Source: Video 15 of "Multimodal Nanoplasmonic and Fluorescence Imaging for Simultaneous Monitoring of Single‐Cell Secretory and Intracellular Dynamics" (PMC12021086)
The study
The authors build a microscope that records label-free secretion signals on a gold nanohole sensor, together with bright-field and fluorescence images, from single living cells kept in open-top polymer microwells.

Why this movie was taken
It is the bright-field record of one B2A2 cell (rat IgM-secreting hybridoma) stably transduced with the cell cycle reporter PIP-FUCCI, on a sensor coated with anti-IgM antibody. The reporter and secretion channels are in separate movies; this one is greyscale bright-field only, a single panel. The large round structure is the microwell (sensing wells are 150 µm in diameter). The solid white line is the cell boundary found by deep-learning segmentation. The dashed white circle is not explained; it is probably the well mask used for analysis. Imaging used a 40X water-dipping objective at 37 °C. Frames are 15 min apart; the printed clock runs from 0 to 720 min. No scale bar.

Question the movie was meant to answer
How do the appearance, size, position and state of the cell in the well change over the recording?

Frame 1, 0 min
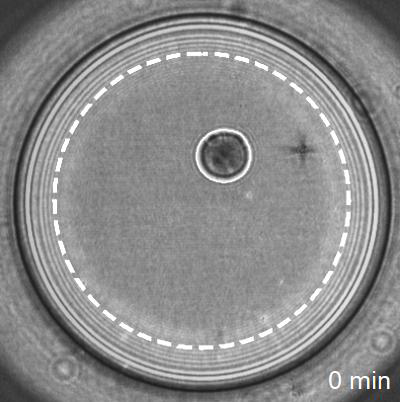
A single B2A2 hybridoma cell, a fusion of an antibody-producing B cell with a myeloma line, sits alone in its microwell and continuously makes IgM. Its rough ER and Golgi assemble and glycosylate the IgM, then vesicles release it at the plasma membrane. Anti-IgM on the gold nanohole floor captures the secreted antibody near the cell, which is what the secretion channel measures. The cell also carries PIP-FUCCI, which reports G1, S and G2/M from the regulated destruction of its two tagged fragments. The experiment can therefore ask whether secretion follows growth and cell cycle progression; this bright-field channel supplies the cell's size, position and integrity over 12 h.

At the start the cell is intact and nearly spherical, lying off-centre and clear of the wall, with no flattening or protrusions. That is the expected shape for a hybridoma, which grows in suspension or only loosely attached, so roundness alone does not indicate mitosis. If the well rim marks 150 µm, the cell is roughly 20 µm across, large enough to suggest it is probably well into its cycle. Its smooth edge and dense, mottled cytoplasm, without blebs or fragments, suggest a viable cell. Neither cycle phase nor secretion can be read from this frame.

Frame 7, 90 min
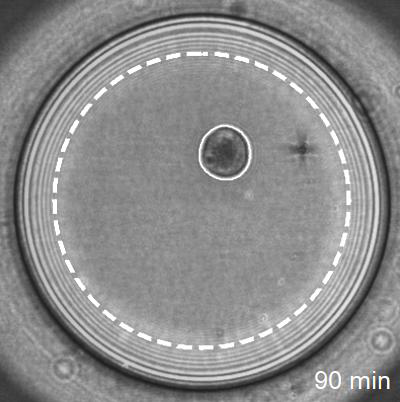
The cell is alive and mechanically active but has neither divided nor travelled. Its outline shifts from round to slightly oval, then bluntly angular around 45–60 min, and ends as a mild oval. The direction of elongation changes from one time point to the next, so the cell is not settling into a polarised, crawling shape. Shifting contractility in the actomyosin cortex probably produces these deformations. They argue weakly against mitosis, when cells usually hold a stiff, round cortex, and no cleavage furrow appears.

The cell's centre moves only about a micrometre. It is probably resting on or weakly held by the sensor floor, so secreted IgM should keep being captured around the same spot. Its mottled interior rearranges, consistent with organelle movement or cell rotation, though focus could contribute.

The cell shows no clear net growth. With a doubling time of roughly 12–20 h, typical of hybridomas, 90 min would widen it by only a few percent, within the scatter of the outline. The smooth, unblebbed edge still indicates viability.

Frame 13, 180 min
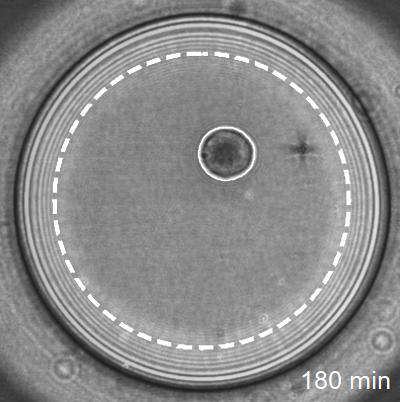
The cell stays in place and keeps remodelling its cortex, with no division. It forms a blunt corner on the side facing the nearer wall at 105–120 min, then becomes a slanted oval bulging on the opposite side at 150 min, and relaxes to a smooth, slightly wide oval by 180 min. Each bulge is gone within one or two frames and the cell's centre barely moves, so local cortical contraction and relaxation, without stable polarity or firm traction, remains the likely cause. The final rounding is too mild to suggest mitotic entry.

A dark granule, perhaps a vacuole, lysosome or lipid droplet, recurs near the cortex on the side away from the nearer wall. Its persistence weakens my earlier suggestion of whole-cell rotation and favours local organelle movement.

The cell has begun to enlarge. Its outlined area stays about 5% above the average of the first 90 min from 120 min on, more than the 1–2% that shape changes add from frame to frame. That fits interphase biosynthesis, although slight flattening could contribute. Its edge remains intact.

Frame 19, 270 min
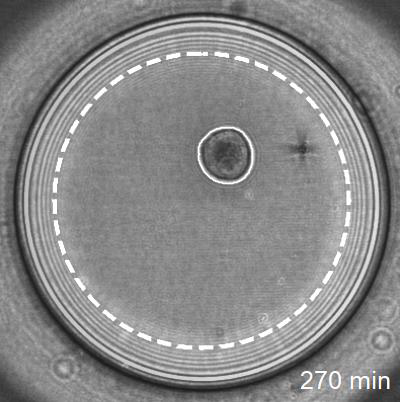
The cell stays in interphase-like behaviour: it holds its place and keeps reshaping its cortex, without rounding up persistently or forming a furrow. Its long axis switches from wide at 180 min to slanted at 210 min, wide again at 255 min and slightly tall by 270 min, while its centre wanders by no more than about 1.5 µm. The cell therefore still shows no lasting polarity. Fluctuating cortical tension remains the likely cause, though slight rolling of a loosely held cell could add to it.

The dark granule moves back and forth near the cortex on the side away from the nearer wall through 240 min, then is not seen at 255 or 270 min. It has probably moved out of focus, by organelle transport or partial cell rotation; fusion, breakdown or release cannot be excluded. This loss makes rotation plausible again, after I had downweighted it.

Growth is now supported. Outlined area rises another 4–5% in this interval and stands about 12% above its value at 0 min, well beyond the scatter from shape changes. If the cell keeps its near-spherical form, it has gained nearly a fifth in volume in 4.5 h, a normal pace for a hybridoma cell making protein for its next division. The intact, unblebbed edge still suggests viability.

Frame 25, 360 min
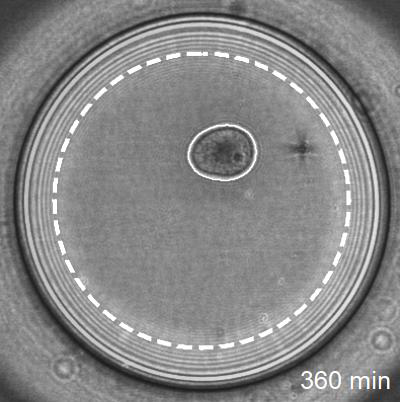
The cell probably enters mitosis in this interval and swells. Through 330 min it still alternates between rounded and bluntly angular shapes and grows slowly. At 345 min it is abruptly larger and the roundest it has been, with about 11–13% more estimated volume than one frame earlier, too fast for biosynthesis. Mammalian cells typically swell by 10–20% in early mitosis (PMC6534395), as water follows ions into the cell. In the companion reporter record of this cell, the cell cycle signal, concentrated in the nucleus until 270 min, spreads progressively and fills the whole cell by 345 min, as expected when the nuclear envelope opens.

By 360 min the cell is a smooth oval about 1.2 times longer than wide. It extends mainly at one end, on the side away from the nearby dark star-shaped mark, and its centre moves less than 2 µm. Outlined area is now about 20% above 270 min, mostly gained in the last 30 min. If the oval is as tall as it is narrow, its volume is some 15–20% above that at 330 min, so swelling can explain most of the enlargement. The thinner dark rim and clearer interior leave room for some flattening.

The elongation is probably not anaphase: no furrow or separated chromosome masses are visible, and the companion reporter is still present. A distinct dark, ring-like granule appears near the other end, perhaps a vacuole or lysosome; I cannot link it to the earlier granule. The intact edge argues against cell death.

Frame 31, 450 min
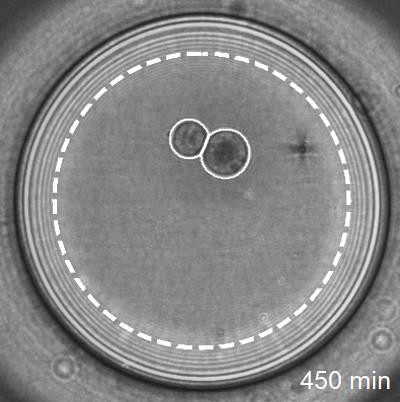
The cell has divided, apparently unequally. It relaxes from its oval at 360 min to a nearly round outline by 390–405 min while staying enlarged, its estimated volume still about 15–20% above that at 330 min, consistent with a swollen cell in mitosis. By 420 min it has been partitioned into three joined lobes with a round bleb, some 7–8 µm wide, beyond one end; by 435 min only two touching bodies remain. In the companion reporter record of this cell, the signal persists to 405 min and is almost gone at 420 min, as expected when the anaphase-promoting complex destroys the geminin fragment, so anaphase and furrowing fall within those 15 min. At 450 min both daughters are smooth and round, about 20 and 15.5 µm wide, so the larger holds about twice the volume if both are spheres.

The three lobes probably reflect strong cortical contraction and blebbing during cytokinesis; polar blebs commonly release pressure in dividing cells (PMC7423972). The neck is narrower between the end lobe beside the bleb and the middle lobe than between the other two. Rough volumes fit the end lobe and its bleb forming the smaller daughter, and the middle lobe being drawn into the larger. A three-way division with one failed furrow is also possible, and could leave the larger cell binucleate; no chromosomes can be resolved to decide. The recovered smooth edges argue against apoptotic fragmentation.

The two daughters together hold about a fifth less estimated volume than the mother at 405 min and close to her volume at 330 min, so the mitotic swelling has probably reversed. IgM release, if it continues, now probably has two adjacent sources.

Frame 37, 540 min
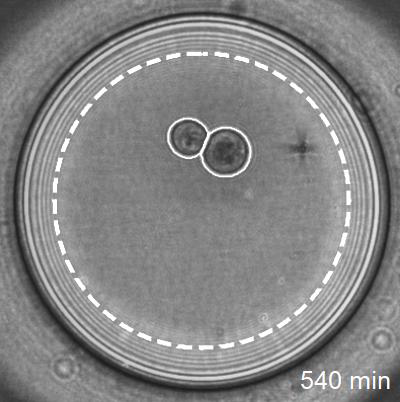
The two daughters settle into a stable, unequal pair. Neither divides again or drifts away, and both remain near-spherical, about 20 and 16 µm wide, pressed together along a short, flattened contact. The size gap therefore was not a passing effect of blebbing. If a wide cytoplasmic bridge remained, the smaller cell's higher curvature pressure could push contents into the larger one, so the steady sizes suggest the bridge is sealed or very narrow. Abscission itself, and any midbody, cannot be seen. No third body re-emerges, so the extra lobe's absorption looks lasting, and the larger cell could still be binucleate.

Dark granules rearrange in both cells, most clearly in the smaller one around 495–510 min, probably by organelle movement or slight rotation. Early G1 growth would add only a few percent to diameter, too little to separate from outline scatter. The two cortices behave differently. The smaller cell becomes mildly oval or blunt between 480 and 525 min, departing from a circle about as much as the mother did in interphase, and is rounder again at 540 min. The larger one stays almost circular. Interphase-like cortical contractility has therefore probably resumed in the smaller cell, while the larger may hold a tenser or more uniform cortex. Their intact edges still suggest viability.

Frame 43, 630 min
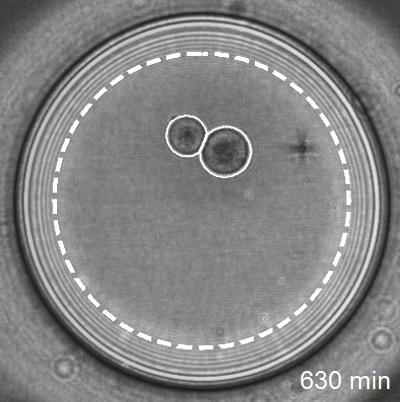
The daughters remain a viable, unequal pair, and the smaller one continues its mild cortical reshaping. It becomes slightly oval at 570 min and bluntly angular at 615 min, then rounds again, while the larger cell stays nearly circular. The difference in cortical behaviour between the sisters therefore persists. The flattened contact also persists and the smaller cell shifts only about a micrometre, so adhesion or a remaining thin intercellular bridge probably holds them together.

Both outlines are about 2–3% wider than at 540 min. That matches the growth expected over 90 min in early interphase. The larger cell has no growth advantage that can be measured here. In the companion reporter record of the same pair, the signal lost at division starts to climb in both daughters from about 555–570 min. If it is the geminin fragment of PIP-FUCCI, which accumulates from S phase onward (PMC11564245), both are probably leaving G1 at about the same time.

Organelles keep rearranging: a ring-like body, probably a vacuole or lysosome, appears near the larger cell's edge at 600–615 min and is lost by 630 min, perhaps by moving out of focus. Nuclear number remains unresolved.

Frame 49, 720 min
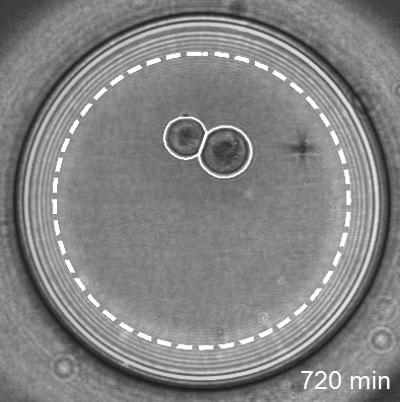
The two daughters end the recording as a viable, still-attached pair in interphase, about 5 h after cytokinesis. Both stay near-spherical and neither divides again. They are now about 21 and 17 µm wide, roughly 6% and 8% wider than at 450 min. Together that equals about a fifth more volume if they are spheres, in line with a 12–20 h doubling time, so ordinary biosynthetic growth is enough to explain it. This slow, sustained trend supports growth better than any single interval did. Both cells gain in similar proportion, so the unequal split has not obviously slowed the smaller one.

The companion reporter signal keeps climbing in both and concentrates centrally, most clearly in the larger. If it is the geminin fragment, the sisters have probably entered S phase nearly together.

Their shared contact keeps about the same length, consistent with stable adhesion, although a thin residual bridge cannot be excluded. In the larger cell, a ring-like body is visible near the edge again at 645 min; a dark granule, probably a lysosome or vacuole, then appears near the cortex opposite its sister, shifts inward by 690–705 min and is no longer distinct at 720 min. A dark speck just outside the smaller cell could be a tiny bleb or attached debris. This bright-field view does not resolve nuclear number or IgM output.

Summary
A B2A2 hybridoma cell makes IgM in its rough ER and Golgi and releases it by exocytosis. Anti-IgM on the floor captures this antibody while the cell grows and divides. From 0 to 330 min the single cell stays almost in place and widens slowly from about 21.5 to 23 µm, roughly a fifth more volume. It changes repeatedly between round, oval and bluntly angular, probably through fluctuating actomyosin tension. At 345 min it enlarges abruptly and becomes very round, stretches into an oval at 360 min, then rounds again by 390–405 min while staying enlarged, probably as a swollen mitotic cell. At 420 min it is partitioned into three lobes with a bleb; by 435 min two touching bodies remain. At 450 min they measure about 20 and 15.5 µm. The daughters stay attached and intact, and reach about 21 and 17 µm by 720 min, about a fifth more volume together, as expected from interphase growth.

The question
The movie answers clearly for appearance, position and, through its trends, size; less so for state. The cell stays near its starting site (0, 180 and 360 min), swells (345–405 min), divides (420–435 min) and leaves two unequal, attached daughters (450–720 min). Steady widening of the outline supports growth of the mother (90–330 min) and of both daughters (450–720 min), assuming their height changes in proportion. Smooth, intact edges suggest viability without proving it. Bright-field shows neither chromosomes, abscission nor IgM. The companion movies of this cell supply part of the missing state. A reporter signal that behaves like the geminin fragment is nuclear at first, spreads through the cell by 345 min, is almost gone by 420 min and rises again in both daughters from about 555–570 min. Mitosis therefore probably began by 345 min, anaphase fell between 405 and 420 min, and the daughters probably entered S phase before the end. The three-lobed stage is caught in only one frame, so its mechanism stays open.

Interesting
1. The division passes through three lobes and ends unequally, with the larger daughter about twice the smaller in volume. Rough volumes suggest that the middle lobe joined the larger daughter and the bleb the smaller. Polar blebbing could have displaced the furrow, or a multipolar division could have partly failed, leaving the larger cell binucleate. The inequality is fairly certain; the cause is not. Imaging DNA, tubulin and myosin every minute would test it.

2. The mother swells for at least an hour before dividing. Her estimated volume at 360–405 min is about 15–20% above that at 330 min, within the 10–20% swelling typical of mitosis (PMC6534395), and the daughters together return close to the earlier volume. Confidence is moderate, because height is unknown. Confocal or volume-exclusion imaging would measure it.

3. In the companion secretion movie, the IgM signal a short distance from the cell climbs until about 330 min, stays nearly flat until about 435 min and then climbs again. Secretion may pause in mitosis, as would be expected if ER-to-Golgi traffic stops. The display scale and the masked area around the cell limit this; raw capture rates from several dividing cells would test it.

4. The daughters stay in contact for about 5 h along a flattened contact of steady length. Adhesion or delayed abscission could explain this. The contact is certain; a bridge is speculative. Midbody labelling and photobleaching of a cytoplasmic dye in one daughter would test for continuity.

